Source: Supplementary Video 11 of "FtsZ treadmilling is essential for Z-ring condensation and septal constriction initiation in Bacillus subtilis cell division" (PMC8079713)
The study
The authors film the division protein FtsZ in live, rod-shaped Bacillus subtilis. FtsZ filaments form a band at mid-cell, the Z-ring, and move by treadmilling (adding subunits at one end, losing them at the other). The authors ask what treadmilling does at each stage of division.

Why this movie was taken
It is one of several movies of cells given PC190723 (PC19), an FtsZ inhibitor known from earlier work to stop treadmilling. Cells of strain SH130 carry FtsZ-GFP (white) at the native locus and lack hag. They lie flat in a microfluidic device under constant flow, probably in rich medium at 37 °C with 10 µM PC19. One frame per minute; clock in h:min, from -00:10 to 00:55, with zero probably the arrival of PC19. "+PC19" marks treatment. A red circle marks one Z-ring; its division stage is not stated in the caption. Scale bar 5 µm.

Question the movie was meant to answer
What happens to the circled Z-ring, and to FtsZ elsewhere in the cells, after PC19 is added?

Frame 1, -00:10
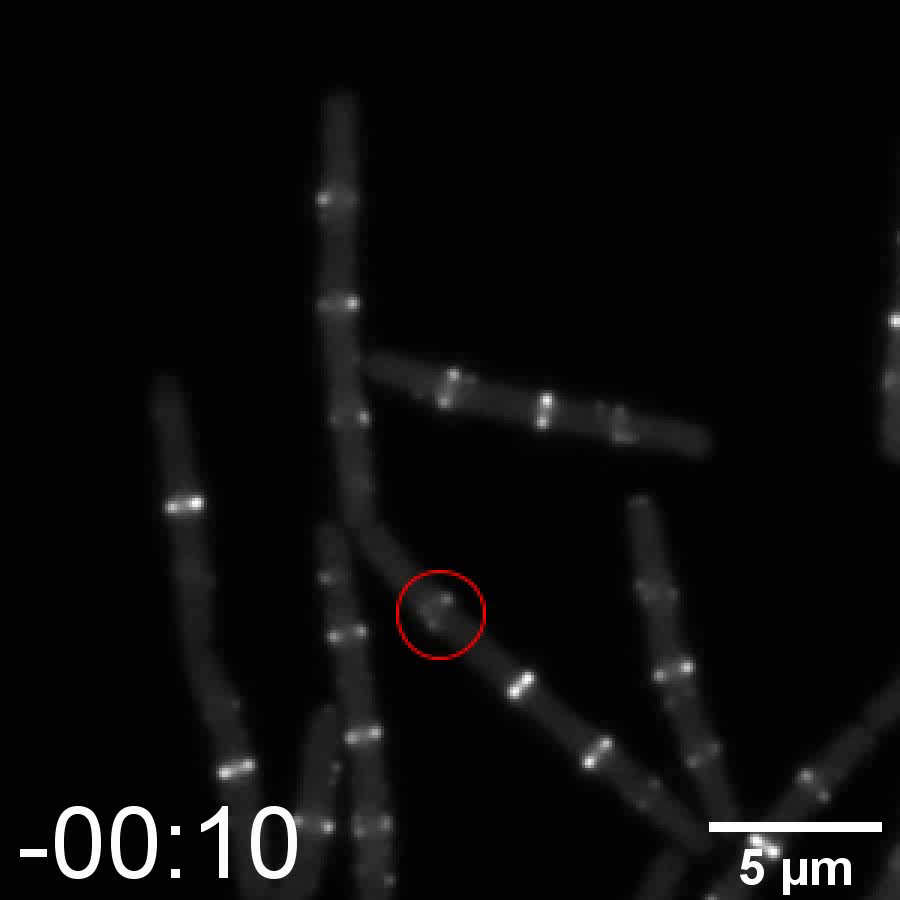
These rod-shaped *B. subtilis* cells are growing untreated, ten minutes before the clock's zero, with division machinery at several stages of assembly. FtsZ is a tubulin-like GTPase. Its subunits exchange between a cytoplasmic pool, seen as the dim FtsZ-GFP glow filling each rod, and short membrane-bound filaments that treadmill around the circumference. From other work, the filaments first occupy a loose zone at mid-cell, then condense with help from FtsZ-binding proteins into a tight Z-ring, which recruits the enzymes that build the septum. Lacking flagellin (*hag*), the cells cannot swim.

Successive rings lie a few micrometres apart along each filament, which is probably a chain of unseparated cells. A ring viewed from the side appears as paired spots at the cell edges, where its fluorescence overlaps in projection. The circled site holds little FtsZ, in faint patches spread along the cell axis, which suggests a nascent, uncondensed ring. The next two sites down the chain carry bright, narrow bands, so they are condensed; the nearer looks slightly narrower than the cell and may be constricting.

PC19 will test which of these structures still need treadmilling to mature. Treadmilling itself cannot be judged from one frame.

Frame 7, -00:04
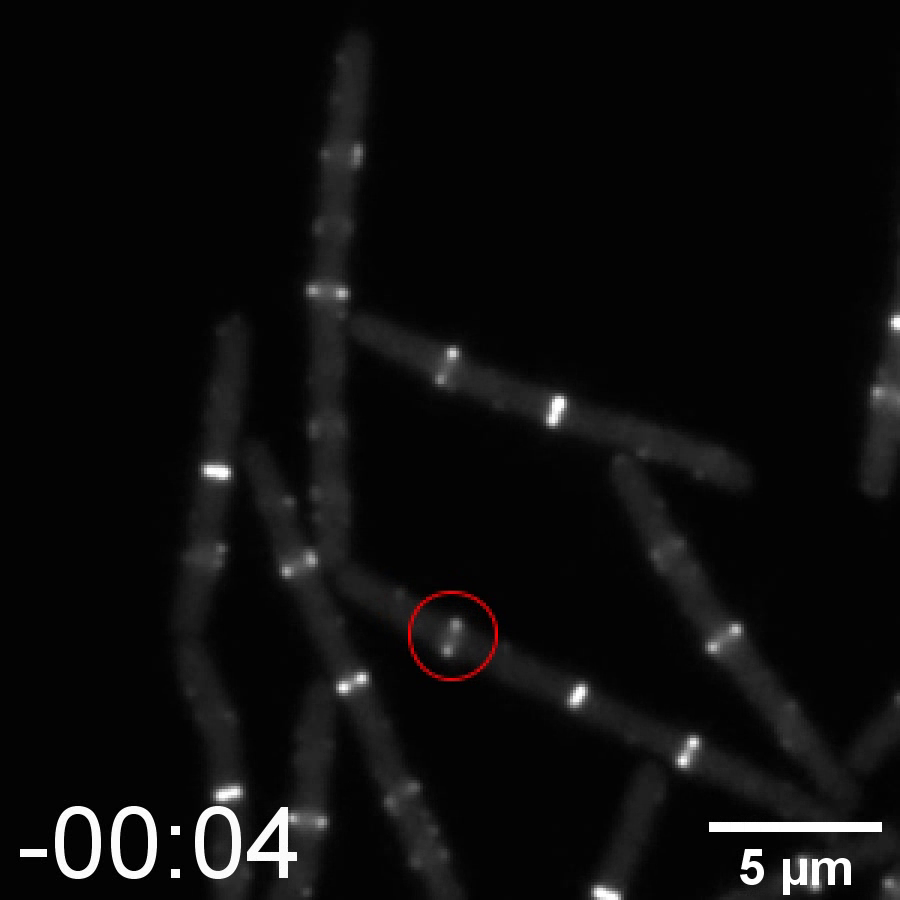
Before PC19 arrives, FtsZ at the circled site is gathering from loose patches into a single narrow band, with a weak spot at each cell edge by -00:04. This supports the earlier reading of a nascent ring. Treadmilling filaments are probably being drawn together and bundled by FtsZ-binding proteins, though one frame per minute cannot resolve their motion. The band is still much dimmer than its mature neighbours, and FtsZ at some other early sites remains patchy or flickers between banded and diffuse, so condensation is not a steady process.

The next ring down the chain is now constricting: its paired spots have merged into a compact band clearly narrower than the cell, as expected when septal synthesis closes inward. Bright rings in two neighbouring chains show a similar merging of spots. Meanwhile the cells elongate fast, with the spacing between rings in the circled chain growing by about a quarter in six minutes. This is the untreated baseline: assembly, constriction and growth proceeding together.

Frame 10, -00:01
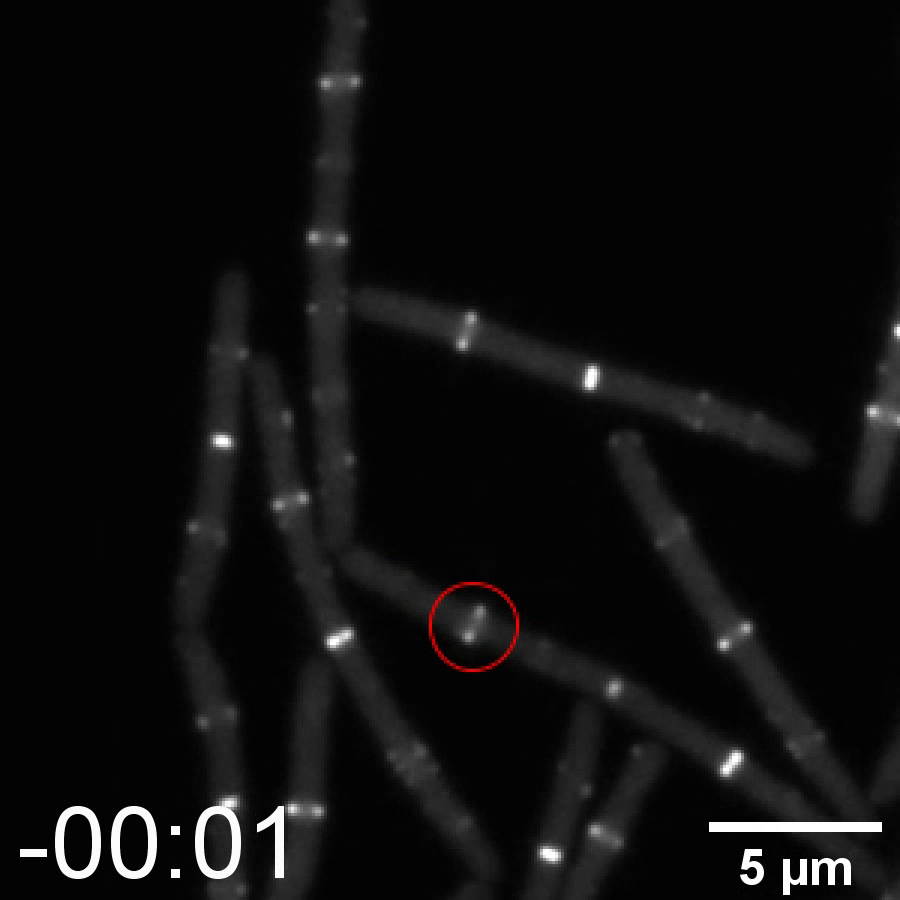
Still before PC19, one division in the circled chain is nearing completion while new ones assemble nearby. The constricting ring next to the circled site shrinks and dims to a small spot by -00:01. FtsZ is probably leaving as the septum closes, and its subunits can rejoin the cytoplasmic pool. The following ring shortens into a bright bar as its edge spots draw together, suggesting that constriction has begun there. A ring in the chain to its left changes similarly.

FtsZ is also marking sites for the next round: faint patches appear between the circled ring and the closing septum, and in cell halves beside still-constricting rings in other chains. Near the top of the longest chain, an uneven patch sharpens within a minute into paired spots and holds, so condensation can be quick.

The circled ring gains roughly a fifth more FtsZ and keeps its spots about 0.7 µm apart, the same spacing as other condensed, unconstricted rings. It is now about as bright as several of those, though far dimmer than the constricting bands. It therefore meets PC19 as an apparently condensed but recently assembled ring, with no visible constriction.

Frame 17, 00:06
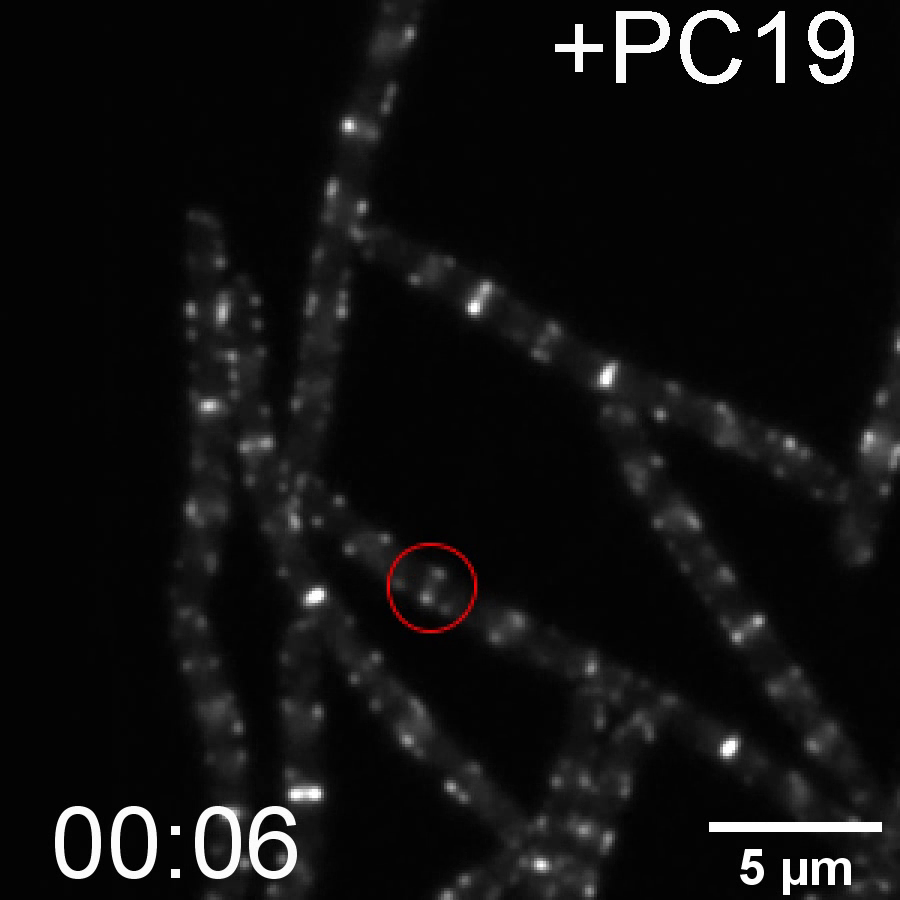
PC19 pushes FtsZ out of the cytoplasmic pool and into scattered assemblies within about a minute. The even glow still present at 00:00 falls by about a quarter by 00:01, and FtsZ-GFP foci appear along the cell edges and persist to 00:06. From other work, benzamides such as PC19 give FtsZ polymers that resist disassembly and scatter FtsZ into non-productive foci [PMC4832351]. Short filaments therefore probably nucleate wherever FtsZ meets the membrane and cannot be recycled to mid-cell. Broader patches also form between established rings, but they remain loose.

The circled ring not only stops maturing but loses about 40% of its FtsZ by 00:04–00:06. Its spots stay about 0.7 µm apart, with separate foci flanking them. Other rings fare differently. The bright ring further down the circled chain shrinks into a compact spot, as does one in the chain to its left, so constriction already under way apparently continues. The upper ring of the upper-right chain, still full-width, gains about half as much FtsZ again.

Elongation almost stops from 00:00 to 00:02 and then resumes below its earlier rate. The pause could come from the drug or from the medium switch.

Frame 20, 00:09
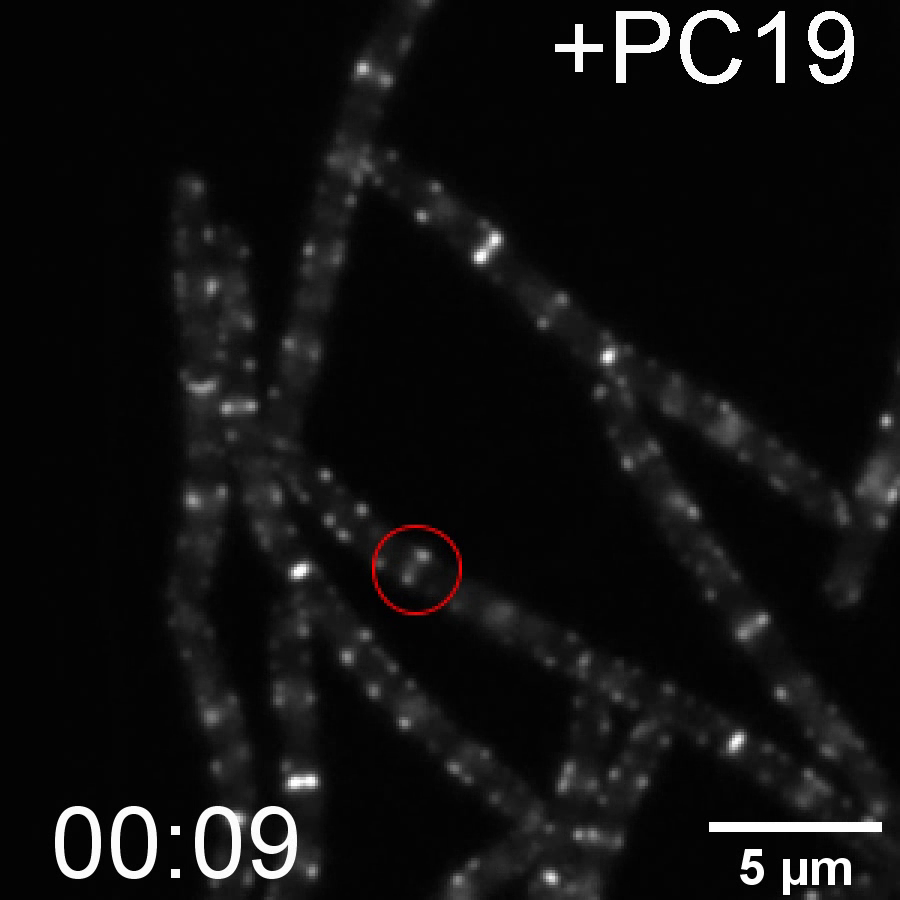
PC19 now holds young division sites in a stalled state, while rings already closing keep going. The circled ring neither gains FtsZ nor narrows: its two edge spots and the faint bar between them stay dim and full-width throughout. With treadmilling probably arrested, its filaments may persist without being drawn into a denser band.

FtsZ along the neighbouring stretch toward the upper end of the chain changes from a loose patch into separate edge foci that do not gather into a ring. Between the two bright rings of the upper-right chain, however, scattered FtsZ resolves into one faint pair of spots, so some local rearrangement remains possible. One frame per minute cannot tell filament movement from loss and renewed assembly.

The lower of those two bright rings shortens from a bar to a smaller spot, supporting continued constriction; the upper stays full-width. Ring spacing in this chain and the circled one grows by about 8%, so elongation continues under the drug.

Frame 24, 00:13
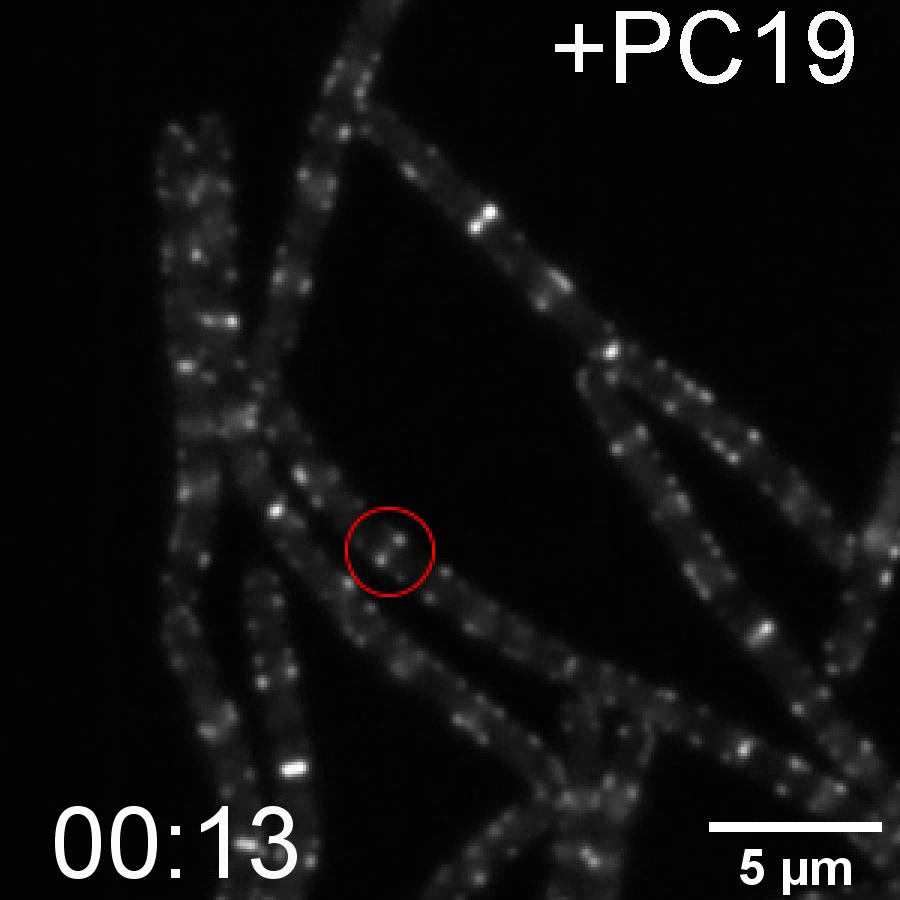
PC19 continues to separate rings by maturity: several established rings complete or advance constriction, while the circled young ring stays arrested. Its paired spots keep about the same separation and dim signal, with no net tightening or inward movement. By contrast, the bright ring low in the neighbouring left chain shortens from a bar across the cell to a narrower one, and another left-hand ring collapses to a central spot. The compact ring further down the circled chain dims sharply, probably because FtsZ is leaving as its septum closes. Septal enzymes already at work may no longer need treadmilling.

The faint pair between the two upper-right rings instead spreads along one cell edge, so its earlier appearance did not lead to a condensed ring. In the adjacent branch, a loose patch also breaks into edge foci. Ring spacing in these chains grows by roughly 11–14% in four minutes, so stalled assembly does not reflect halted growth.

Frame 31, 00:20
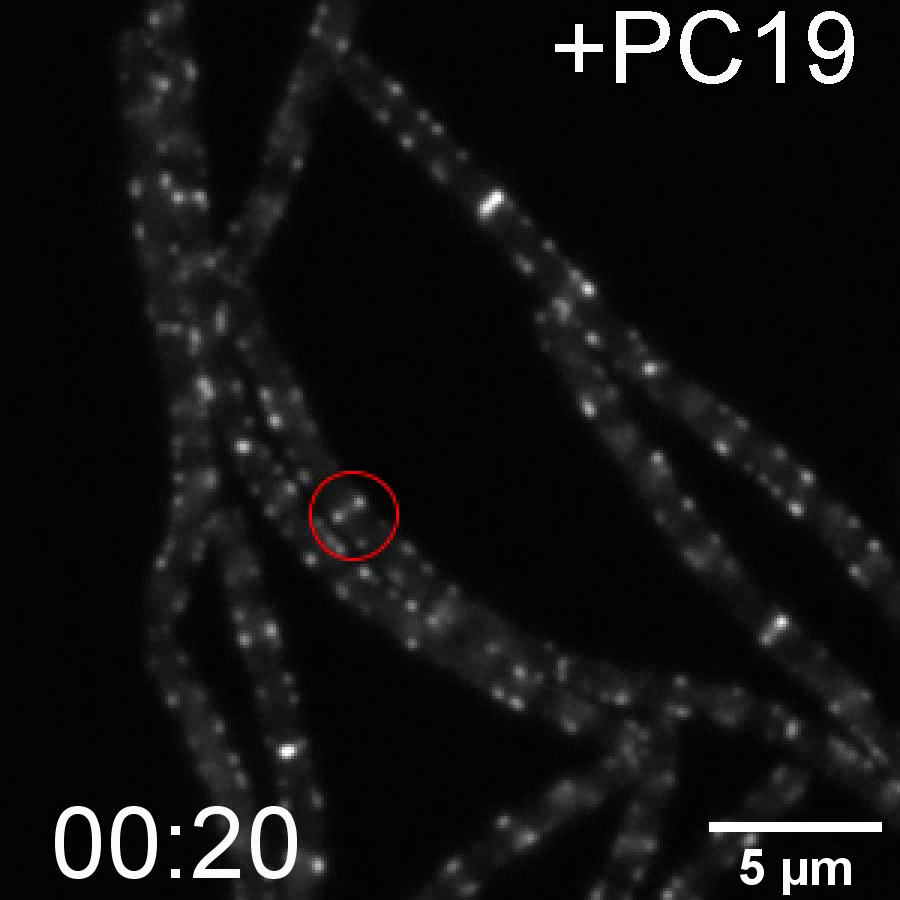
PC19 still holds the circled ring in arrest, while denser rings go on closing. The circled pair of spots keeps nearly the same separation and does not brighten lastingly over these seven minutes. Extra foci beside it come from the neighbouring chain, which has drawn alongside. A loose pair above the bright left-hand ring flickers between patch and spots but likewise never condenses.

The upper bright ring of the upper-right chain changes from paired spots to a continuous bar between about 00:16 and 00:18, and shortens from about 0.95 to 0.8 µm across the cell by 00:20. Its FtsZ is therefore moving inward well into treatment, although this ring was still full-width when PC19 arrived. Its septal enzymes were probably recruited before treadmilling stopped. The left-hand ring shortens to a compact spot, and the lower upper-right ring dims as its septum probably finishes closing.

Between rings, FtsZ is increasingly split into edge foci. Ring spacing widens by 20–25%, so cells lengthen without visibly assembling condensed new rings, and elongation is back near its pre-treatment rate.

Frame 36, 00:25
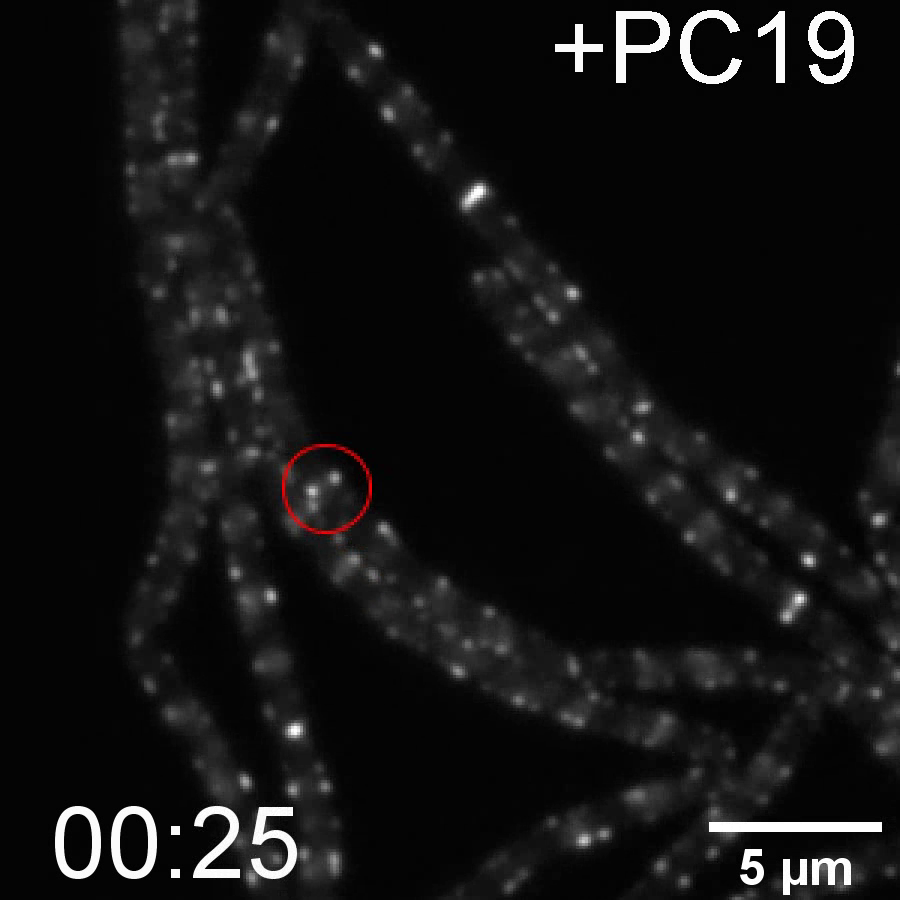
Under PC19, FtsZ stays trapped at the young site without being organised, while the cells go on lengthening. The circled ring's two main spots keep the same separation and remain dim. By 00:25 one side shows a further focus displaced along the cell, so the structure looks slightly looser rather than tighter, though one frame cannot show whether that lasts.

The denser rings now progress unevenly. The left-hand ring finishes shrinking from a short bar to a round spot, as expected late in septum closure. The bright upper-right bar does not shorten measurably, and the bright paired-spot ring in the adjacent branch also holds its width. Brightness alone therefore does not predict rapid closure; these rings may be constricting slowly or be stalled.

Elsewhere, FtsZ repeatedly shifts between edge pairs and patches, partly perhaps through rotation or focus, with no lasting dense ring. The free end of the adjacent branch slides along its neighbour as its distance to that ring grows by about 17%, so growth remains fast.

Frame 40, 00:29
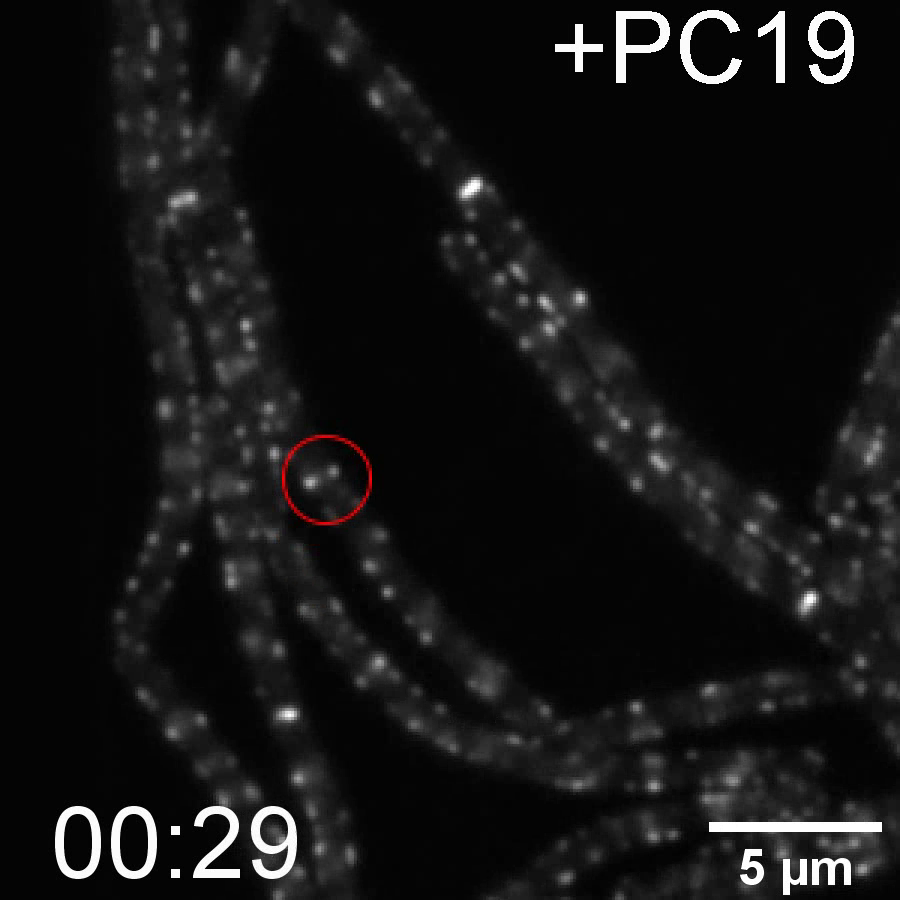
Growth continues under PC19 while the circled site stays arrested. Its paired spots keep the same separation and dim signal, and the extra focus seen at 00:25 is gone within a minute or two, so the apparent loosening did not last. As the neighbouring chain pulls away, the circled chain shows only edge foci and loose patches over the next few micrometres, with no condensed ring. Filaments there probably assemble but are not gathered.

Both bright right-hand rings now advance. In the adjacent branch, two spots merge by 00:27 into a shorter, lopsided bar, so that ring was probably constricting slowly rather than stalled. The upper-right bar shortens from about 0.75 to 0.65 µm, continuing its inward movement. The left-hand ring stays compact, about 0.5 µm across with small frame-to-frame changes that lie near the resolution limit. These rings were all assembled before treatment, so septal synthesis probably carries on without treadmilling.

The distance from that branch's free end to its ring grows by about 12% in four minutes, so elongation has not slowed to match the block in division.

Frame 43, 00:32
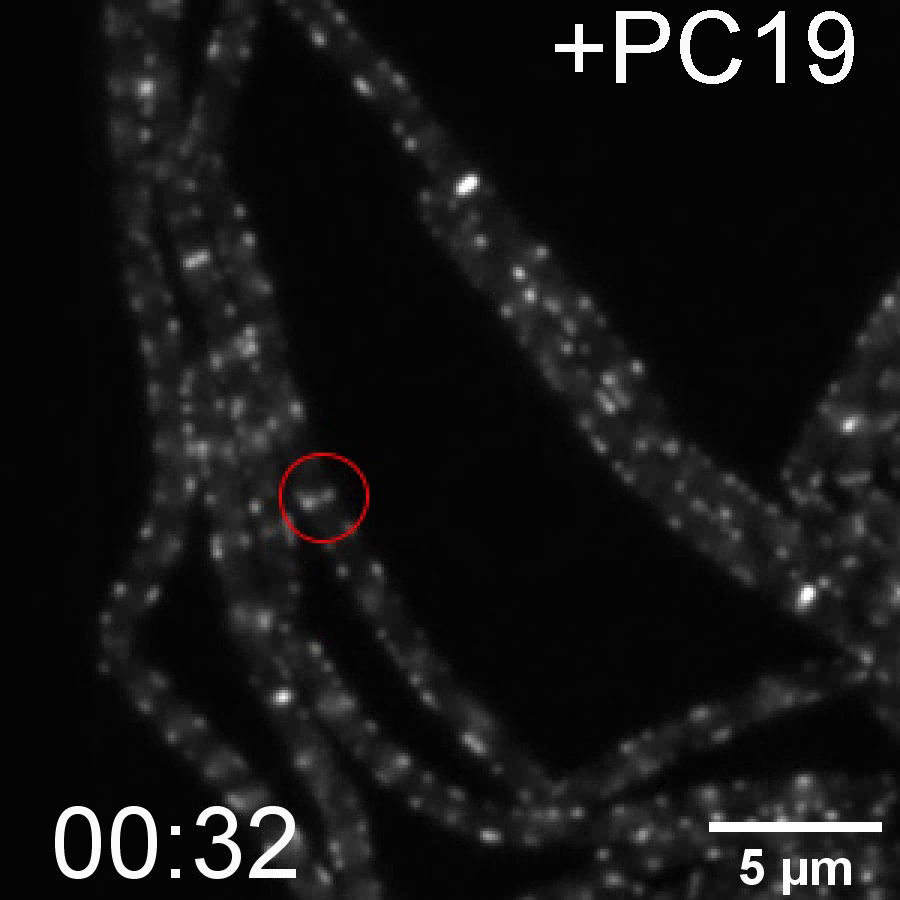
PC19 continues to keep the circled ring from gaining a dense band, but its appearance shifts. At 00:31 its two edge spots move from about 0.7 to 0.6 µm apart, one dims, and a faint bridge of FtsZ appears between them, both lasting to 00:32. This could be slight narrowing. However, the spots also look more blurred and the bridge brighter, as expected if the view now catches more of the ring's top or bottom, so tilt or focus is at least as likely. The ring shows no clear gain of FtsZ.

Further down the circled chain, FtsZ in a loose patch collects into a brighter streak along one cell edge within a minute and stays there to 00:32. The streak runs along the cell rather than around it, so FtsZ can still concentrate locally without forming a ring. Stabilised filaments have probably clustered there.

The left-hand ring remains a compact spot and dims slightly, consistent with late closure. The two bright right-hand rings hold their size over these three minutes. The adjacent branch's end-to-ring distance grows by about 8%, so elongation still outpaces division.

